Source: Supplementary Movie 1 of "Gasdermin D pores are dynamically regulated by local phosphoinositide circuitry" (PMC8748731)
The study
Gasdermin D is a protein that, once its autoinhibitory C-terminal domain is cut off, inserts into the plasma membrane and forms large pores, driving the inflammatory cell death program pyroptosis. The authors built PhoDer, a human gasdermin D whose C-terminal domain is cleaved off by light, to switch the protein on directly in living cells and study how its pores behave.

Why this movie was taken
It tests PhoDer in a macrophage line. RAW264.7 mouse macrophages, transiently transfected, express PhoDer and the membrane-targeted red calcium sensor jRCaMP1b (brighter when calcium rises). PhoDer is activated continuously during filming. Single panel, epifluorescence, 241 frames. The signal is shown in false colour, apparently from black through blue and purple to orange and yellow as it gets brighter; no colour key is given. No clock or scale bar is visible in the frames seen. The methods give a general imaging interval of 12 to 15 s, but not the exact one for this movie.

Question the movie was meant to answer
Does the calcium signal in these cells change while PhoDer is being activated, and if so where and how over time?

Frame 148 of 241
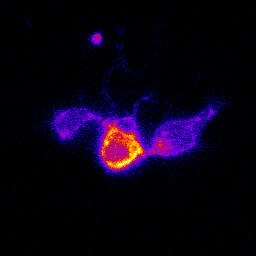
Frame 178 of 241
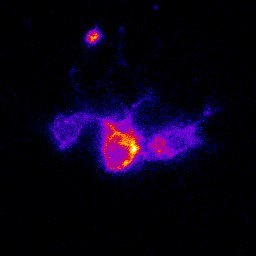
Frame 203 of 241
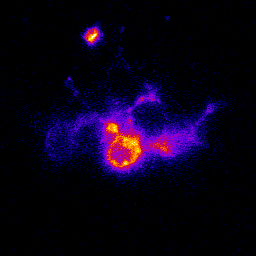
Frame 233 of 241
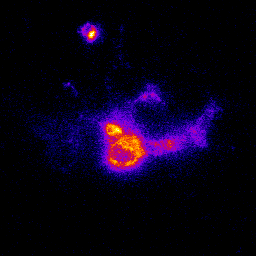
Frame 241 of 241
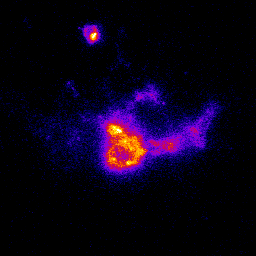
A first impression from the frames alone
A bright knob forms at the lobe's stalk as the lobe loses its outline, as if the cell were sealing off a failing compartment. Seen: in the sampled frames the shoulder is moderately bright at 186, a compact knob at 193 and 199, and strong at 203–206. Over the same interval the lobe goes from a clear ring (186) to a broken thin rim (199) to haze (206–213). The stalk fades after 206, while the main body and the knob keep their signal to 241. Established: calcium entering through a membrane wound recruits ESCRT and actomyosin, which can constrict or pinch off damaged membrane. Inference: the lobe may be sacrificed while its neck is constricted and resealed, so the body survives. Alternatives are membrane from the lobe being pulled back into the knob, or two neighbouring cells changing independently. The knob stays locally bright for some 45 frames. Free calcium should diffuse away from it, so the knob needs either restricted exchange or gathered membrane.

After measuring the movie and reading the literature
Bright knob beside fading lobe; sealing not shown
In one movie of light-activated gasdermin D in macrophages, a cell-sized lobe fades and swells while a bright knob tightens at the edge of the neighbouring cell body, but the lobe and body already behaved independently long before, so the movie does not show one cell sealing off a failing part.

What cannot be tested comes first. Whether the lobe and body are one cell, and whether a neck closes, needs a dye, a membrane or nuclear label, or z-stacks. None exists. This is one event in one of three movies; the other two show no comparable case.

What is seen. On the shoulder of the central cell a compact bright knob becomes distinct between frames 186 and 206 and lasts to the end. Its core rises from 109 to 143 units while the tissue around it and the body stay level. It is not wholly new: the site was at 122 in frames 150-160, and a spot shows at 181. The lobe peaks at 189, is half gone at 202 and declines slowly from 209. It does not vanish: brightened frames show a fading disc, a crescent on the stalk side and round haloes. Its signal halves as its spread grows, and a nearby filament stays sharp. Leak and ballooning, with some lifting out of focus, fit best (inference).

Was it sealed off? A seal should narrow the stalk and reduce exchange at that time. The stalk shows no consistent narrowing and fades from the lobe end. Exchange was already poor: the lobe failed to rise in the 2 of 2 largest body rises, and the body in the 2 of 2 largest lobe rises. In frames 61-180 the stalk follows the lobe and the knob site follows the body. The boundary therefore predates the knob. The lobe is about 15 um across, cell-sized by the printed bar. Two neighbouring cells is the simplest account, but a poorly coupled lobe of one cell remains possible.

Against this reading: the stalk looks continuous from frame 1; early knob-site and lobe signals share some variation (partial r 0.55), and stalk and knob correlate weakly late (0.37); the knob's half-rise leads the lobe's half-loss by about seven frames. Other regions also change in that window.

The source paper prints a late frame with knob and haze in Supplementary Fig. 1a, uncommented. Its calcium trace peaks near 47 min and falls, as the lobe does and the body does not, so the loss seems already plotted as a cell's response.

The nearest literature is PMC3931818, which I opened: toxin pores confined to blebs are removed, and a destroyed protrusion's base reseals. Sealing off is thus a known idea, shown there with annexin A1. Here only an unexplained knob is left, and I put the sealing case at about 5%.

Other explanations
1) Neck constriction or resealing with the lobe sacrificed: about 6%. For: knob is at the stalk base; its half-rise leads by about 7 frames; late stalk-knob correlation 0.37. Against: no consistent stalk narrowing, fade from the lobe end, boundary already present from frame 61. Decisive test (dye, ESCRT, bleaching across the neck) cannot be run.
2) Lobe membrane pulled back into the knob: about 5%. For: core gains about 4,900 counts, lobe box loses about 14,400. Against: no moving material seen, stalk shows no rise in transit, crescent remains beside the lobe.
3) Lobe leaving focus as sole cause: about 10%, likely a contributor to the haze. For: spread grows. Against: summed signal halves and nearby filament stays sharp (DoG 2.9 at 185, 3.4 at 206); live focus tracking used. A lobe lifting alone cannot be excluded without z-stacks.
4) Persistent local calcium rise at the knob: about 9%. For: knob site fluctuates with the body and was bright at 155-158. Against: lasts over 40 frames.
5) Display scaling, saturation, splicing, bleaching: not sufficient.

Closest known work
PMC3931818 (opened, passages; nearest): in cells perforated by streptolysin O, pores in a bleb raise calcium inside the bleb while the body stays low and are eliminated; Fig. 6B shows a destroyed protrusion whose base reseals and body survives. Same: failing protrusion, surviving body. Differs: HEK/neuroblastoma, toxin, annexin A1 marker that shows resealing; here no marker, and the body also has high calcium.
PMC10050709 (opened, passages): review; blebs sealed by annexin A1 plug, bleb necks contract.
PMC6294780 (opened, passages): pyroptotic macrophages show balloon-like blebs at rupture; same as lobe's end stage, no stalk knob in passages read.
PMC8748731 (source, opened): leak and bubbles; see above.
PMC9592600 (opened, passages; the passages gave no relevant neck detail; ESCRT-III repair per abstract). PMC12501301, PMC13345548 (abstracts only): ALIX and gasdermin pore repair.
Left as new: only an uncommented knob in one movie, of unknown nature.

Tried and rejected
First knob box missed the knob, moved after locating its peak. A fixed stalk box looked flat because of body glow; replaced by ridge contrast. Hole filling did not confirm a vesicle-like knob. Peak-coincidence counting had no power, and over 61-241 lobe-body correlation is weakly negative (-0.23, p 0.037), not zero. Fluctuation results depend somewhat on box and detrending: knob-lobe 0.52 in a check versus 0.18 in a check for similar early frames. A change map shows the upper spot, right-hand tuft and right arm also changing between 182-190 and 200-208 (log2 0.86, 1.11, 0.85), so coincidence in time is not special to knob and lobe.

